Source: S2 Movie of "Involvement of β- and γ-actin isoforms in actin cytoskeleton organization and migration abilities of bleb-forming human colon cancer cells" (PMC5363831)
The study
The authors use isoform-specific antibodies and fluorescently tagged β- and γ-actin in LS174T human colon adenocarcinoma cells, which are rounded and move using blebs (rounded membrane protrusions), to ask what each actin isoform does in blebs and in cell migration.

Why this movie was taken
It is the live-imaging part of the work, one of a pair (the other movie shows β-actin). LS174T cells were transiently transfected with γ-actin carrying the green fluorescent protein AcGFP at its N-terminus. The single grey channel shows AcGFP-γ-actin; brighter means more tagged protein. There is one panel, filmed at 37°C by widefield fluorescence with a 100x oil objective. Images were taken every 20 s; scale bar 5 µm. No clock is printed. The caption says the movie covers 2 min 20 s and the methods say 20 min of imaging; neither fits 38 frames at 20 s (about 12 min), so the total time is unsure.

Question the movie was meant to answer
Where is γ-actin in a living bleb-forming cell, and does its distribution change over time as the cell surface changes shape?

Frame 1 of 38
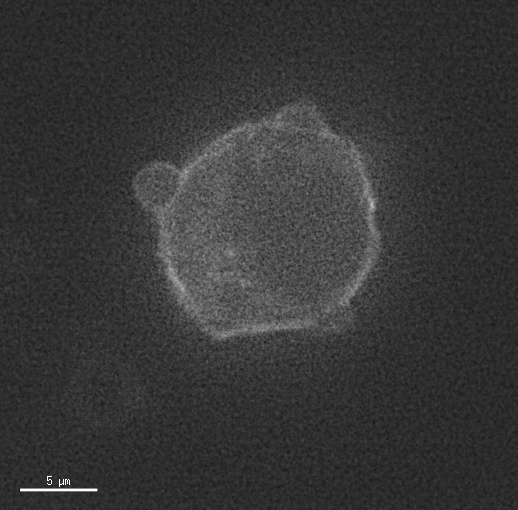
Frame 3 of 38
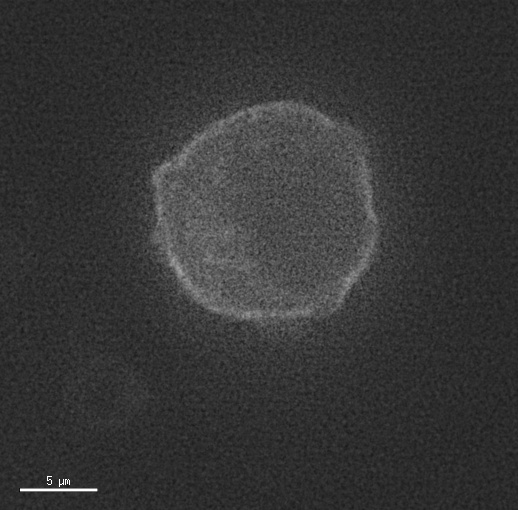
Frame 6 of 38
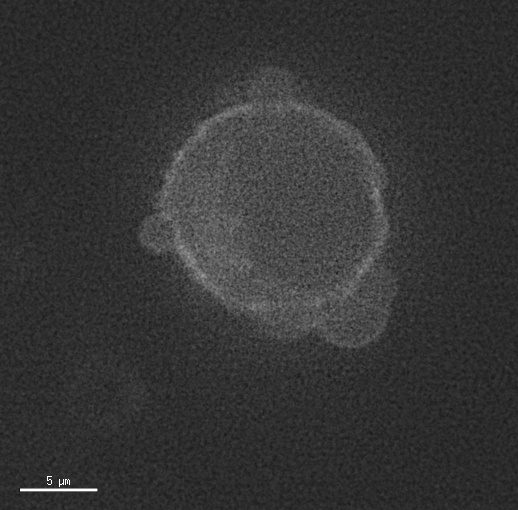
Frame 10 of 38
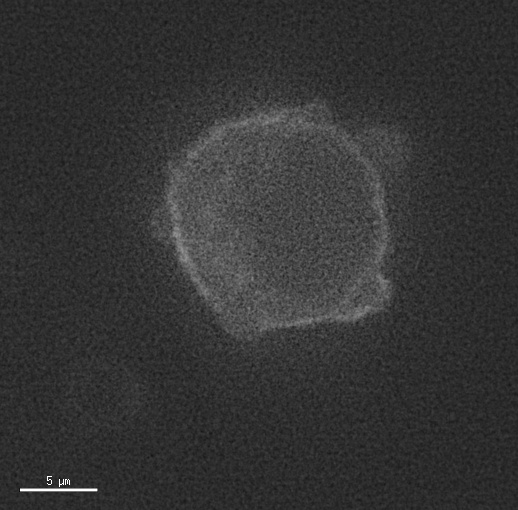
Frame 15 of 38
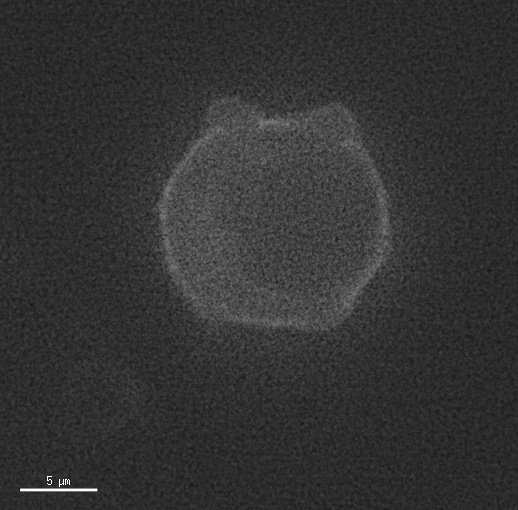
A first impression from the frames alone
The dominant bleb site seems to travel one way around the cell, slightly more than one turn. Seen: the most prominent bleb site goes from upper left (frames 1-2) to lower left flank (4-6), lower right (6-9), upper right (9-11), top right (12-15), top left (13-16), upper left (19-23), left (23-26) and lower left (28-31). Each step is in the same rotational sense, anticlockwise as viewed, over roughly 560 s if the interval is 20 s. Known: some rounded cells show circus movements, in which a bleb spreads around the periphery. Here separate blebs form and retract in turn, so this would be a stepwise version. Inference: a freshly rebuilt, γ-actin-rich cortex may resist blebbing for a while and bias the next bleb toward one neighbour, as in a refractory wave. Cell rolling about the viewing axis could mimic part of it. Weak points: I chose the dominant bleb by eye; simultaneous blebs at the top (5-8, 23-25), bottom (19-22), right (18-21) and lower right (17-18, 26-28) do not fit; the order is lost after about frame 33.

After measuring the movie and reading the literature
One-way bleb travel is mostly chosen by eye
Some of the biggest bulges on one cancer cell can be joined into a one-way trip around its edge, but when all 28 tracked bulges are counted the direction is no clearer than chance, leaving only a weak, unconfirmed lean among the largest ones.

The claim needs three things: a one-way order when no bleb is left out, a repeat in other cells, and a cortex that differs on the two sides of an old bleb. The first fails when all blebs count, the second cannot be run, and the third came out against.

One round cell, about 7 µm in radius by the scale bar, puts out and withdraws blebs all round its edge. The first reader followed the most prominent one anticlockwise for a little over a turn. An angle-time map shows that those blebs are real, and joined by hand they give eight anticlockwise steps and 441°. But the path uses 10 of 24 tracks, and other blebs are present in 23 of 31 frames. In frames 19-23 two large blebs grow together at upper and lower left; the paper's Fig 6b marks both.

With every track scored and simultaneous blebs treated fairly, 20 of 32 pairs are anticlockwise by mid-time (p=0.18) and 23 of 40 by onset (p=0.71). A second segmentation gives the same answer. Two apparent hits of mine came from sorting simultaneous blebs by angle, and I discard them. If any bleb may be chosen, at least 92% of shuffled orders hold a one-way chain as long as the reader's.

Some evidence goes the other way. The 15 brightest tracks lean anticlockwise (12 of 16 pairs, p=0.04; 15 of 21 by onset, p=0.016), and nine bright fragments fit a steady 14° per frame (p=0.046). These are uncorrected and fade at neighbouring cutoffs. Planted waves show that a loose wave could be missed. I therefore leave about 12-15% for a weak bias of large blebs in this cell.

The cell is not turning to produce it: its interior rotates about 15° clockwise in total, with a planted 14° per frame turn recovered as a control.

The mechanism has one ordinary ingredient: the rim is brighter after retraction (1.01 to 1.16, ten pairs, p=0.027). The needed left-right difference is absent. No cause was tested.

The β-actin movie has about four resolved blebs, too few. I found no account of bleb order in the paper's text, Figs 5, 6 and 8, or S1 Table. The nearest paper opened, PMC3989058, discusses coupling between bleb sites but no circuit.

Verdict: real blebs; a circuit selected by eye; at most a weak lean in one cell.

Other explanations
1. Real stepwise anticlockwise bias of large blebs, small ones random: about 15%. For: the large-track lean and the 9-fragment helix above. Against: cutoff dependence (p=0.30 and 0.44 at >13), uncorrected tests, big off-path blebs, no repeat.
2. Refractory, γ-actin-rich cortex steering the next bleb to one neighbour: about 3%; it needs the bias plus a left-right difference in the rim. For: rim brightness at bleb sites rises 1.01 to 1.16 after retraction (10 paired of 11 tracks, p=0.027). Against: no flank difference, -0.007±0.033 (all) and -0.05±0.06 (largest). The rim rise may be folded membrane or residual bleb. The apparent lack of quick repeats at one site (1 pair v 6.6) is confounded by event merging.
3. Whole-cell rotation about the viewing axis: under 1%; the interior turns about 15° the other way. Rolling about an in-plane axis is not excluded as a partial contributor.
4. Fixed weak sites firing again after about 8-12 frames: about 5%. For: 8 same-site pairs v 4.3 expected, p=0.04; zero-shift correlation 0.16 at lags 8-9. Against: total same-site pairs 20 v 29 expected.
5. Movie artefact (duplicated frames, bleaching): about 1%; frame differences steady at 7.3-7.9, map normalised to the interior.

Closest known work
Nearest opened: PMC3989058 (bleb review, opened by word search): in some cells blebs or electroporation reduce bleb growth elsewhere round the perimeter, in M2 melanoma cells local interference does not affect other blebs. Same: asks whether bleb sites influence one another. Different: no direction or circuit. Others opened by word search: PMC5532237 (local membrane geometry predicts bleb sites in Dictyostelium; no circuit found), PMC9337749 (no hit on circus or rotating blebs), PMC4632591, PMC4807848, PMC7817837, PMC7028084 (no match for circus movement). PMC5363831 is the source. Circus movements are long known from general knowledge, but I opened no paper that shows them. What is left as new: nothing established; only an unconfirmed lean among large blebs of one cell.

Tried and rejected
Brightest-site tracking (jumps 60 -> 204 -> 312 -> 136°, 184 -> 146 -> 242°). My own all-track step test (p=0.013-0.018) rejected after finding a tie-order bias. Six-frame chain limit in a check judged unfair, because the reader's path needs a 6.5-frame gap; rerun at 6-10 frames. Watershed onsets are blurred by merging (one event spans frames 1-12), so peak tracks were used as a second list. Same-site refractory test rejected as confounded. Interior dipole angle (165-197°) replaced by registration with a planted-rotation control. No multiple-test correction was applied; with dozens of tests a few p<0.05 are expected.

